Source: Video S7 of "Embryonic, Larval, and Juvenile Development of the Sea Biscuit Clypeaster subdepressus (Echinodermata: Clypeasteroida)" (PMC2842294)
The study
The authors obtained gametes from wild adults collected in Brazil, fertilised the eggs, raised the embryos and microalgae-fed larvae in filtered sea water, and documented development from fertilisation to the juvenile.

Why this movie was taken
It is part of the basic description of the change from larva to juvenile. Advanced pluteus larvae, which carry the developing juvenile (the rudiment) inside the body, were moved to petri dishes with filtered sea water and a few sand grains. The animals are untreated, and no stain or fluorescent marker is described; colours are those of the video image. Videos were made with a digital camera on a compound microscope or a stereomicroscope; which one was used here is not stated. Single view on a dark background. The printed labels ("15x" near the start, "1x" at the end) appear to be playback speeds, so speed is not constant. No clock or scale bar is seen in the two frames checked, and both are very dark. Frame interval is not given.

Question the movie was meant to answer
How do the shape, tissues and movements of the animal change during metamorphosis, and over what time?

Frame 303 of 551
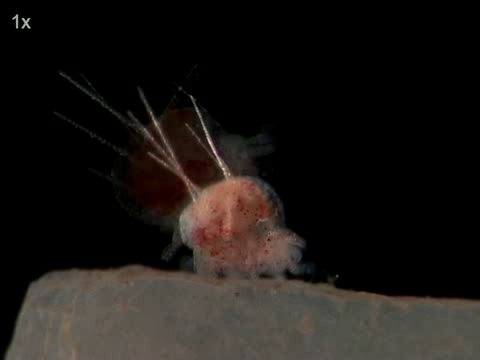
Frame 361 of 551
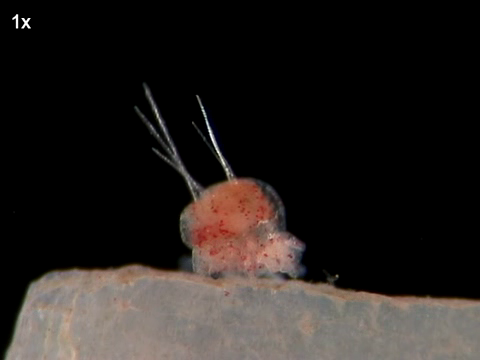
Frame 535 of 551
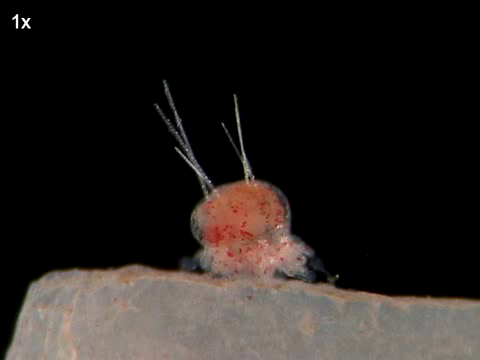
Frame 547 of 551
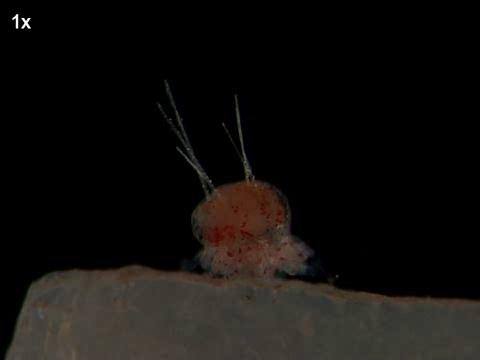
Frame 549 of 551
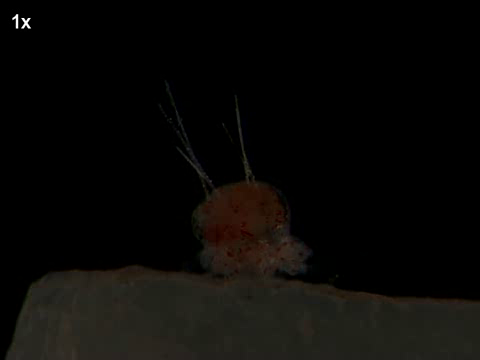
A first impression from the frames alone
The speck moves back and forth in step with the juvenile's creep, so it may mark a pigment cell in an otherwise transparent, working tube foot. Seen: until about frame 378 the speck shifts toward the trailing side. From about 394 to 488 it travels the opposite way, toward the leading flank, clearly farther than the dome outline moves. It then stays nearly still while the base is still. Drift of loose debris would not be expected to reverse and then stop with the animal. Inference: a clear tube foot, visible only by its pigment cell, first lags and then swings ahead during the step. This would be more direct evidence than the notes had that a foot takes part in the creep, though it does not show adhesion.

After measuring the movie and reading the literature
Moving red speck is a clear tube foot
A small red dot sliding over the sand grain below one newly metamorphosed sea biscuit is almost certainly a pigment spot on a nearly invisible tube foot that swings by itself, and it does not simply follow the body's slow creep.

The closing shot of Video S7 shows one freshly metamorphosed sea biscuit creeping over a sand grain. The first reader saw a red speck in front of the grain and suspected a pigment cell in an otherwise clear tube foot, moving in step with the creep. The foot is well supported; the step is not.

The timing speaks against the claim. In 4 of 6 intervals the speck and body are out of step: the speck makes its fastest swing, 14.7 px backwards, as the body starts 1.4 px forwards, and later retreats 5.1 px when the dome has stopped. In 2 of 6 intervals both go forwards. Zero-lag velocity correlation is 0.41, and the best value has the dome leading, but this is about one cycle, so no order is established.

The speck itself is real. It is reddish and was tracked with about 0.1 px jitter over a grain fixed within 0.2 px.

What carries it can be made partly visible. A pale rounded knob lies about 10 px beyond the speck. It appears in 56 of 56 samples against negative values beside the speck, and a search that ignores the speck's position still finds it near the speck in 54 of 55 samples, against 31% by chance. It tilts as the speck swings. A stalk up to the body was clear in only 1 of 6 segments, so a continuous link is inferred.

The comparison cases agree. Neighbouring feet in the shot have red spots near clear tips. In Video S10 one foot with two dark specks swings over a pale grain while body and grain stay nearly still. The paper's Fig. 14A shows red pigment cells on 3 of 7 clearly visible labelled podial tips in the view examined. Of three other movies opened, only Video S10 repeats the finding.

What the foot does for the creep is untested. While the dome advances about 6 px, the tip sweeps about 38 px, so it was not planted then. A searching or recovery swing fits best. A short hold near frames 516-532 could be attachment, but neither adhesion nor force can be measured here.

The paper describes active, suckered podia and their use in locomotion. Pigment cells in tube feet are described in another urchin, as is podial creeping of juveniles. What remains new is the track of one foot in one animal: ordinary anatomy and behaviour, correctly identified by the first reader, with the synchrony overstated.

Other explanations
1. Loose debris or a micro-organism. For: isolated speck, stalk unproven, motion not locked to the body. Against: the knob at constant distance, tilt coupled to swing, red colour, matching foot in Video S10 and Fig. 14A. About 0.03.
2. Sharpening halo or codec block dragged with the speck, explaining the knob only. For: compressed video. Against: one-sided, elongated, tilting; beside-speck values are negative. About 0.02.
3. Reflection or refracted view of a body pigment spot. For: translucent grain. Against: the dome is still during large speck movements. A reflected foot is not excluded. About 0.02.
4. Pigmented spine or sphaeridium. For: both are oral appendages, and spines also bear red cells. Against: a pale rounded tip and 8 px of vertical travel. About 0.02.
5. The foot drives the creep as a planted anchor throughout. For: same direction in 2 of 6 intervals. Against: the tip is not fixed during the creep, and 4 of 6 intervals are out of step. About 0.1; a push by a sliding foot cannot be tested.

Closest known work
Nearest: PMC2842294 (source, opened). Same species; active podia described, and pigment cells on podial tips visible in Fig. 14A. Left as new: only a track of one foot in one shot.
PMC7005274 (opened at passages): intense red pigment cells at tip and base of tube feet in Hemicentrotus. Same anatomy; other species, no motion.
PMC6972954 (opened at passages): juveniles of Hemicentrotus creep by primary podia. Same behaviour; whole-animal motility, no single-foot track in the passages read.
PMC9454927 (opened at passages): photoreceptors and pigment in podial discs; molecular, no locomotion.
PMC10323246 (title and opening only): tube-foot coordination in green sea urchins.

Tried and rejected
Stalk test against displaced-path controls: passed in 1 of 6 segments only, so no stalk is claimed. Phase correlation of the base and spine regions jumped and was discarded; dome correlation was checked by edges. One background control returned NaN and was redone. In f314-345 only 9 background frames were available, so the knob is least certain there. The fixed-window knob search failed in 1 of 55 samples (f344). A fixed bright spot near x=253, y=297 is probably a background residue. The first-listed S10 frame gave a 4.9 px body shift in registration and was not used. Frame rate and scale are unknown, so no physical speeds or sizes are given. Not possible here: a view with higher contrast, other juveniles creeping in side view, or any test of adhesion.

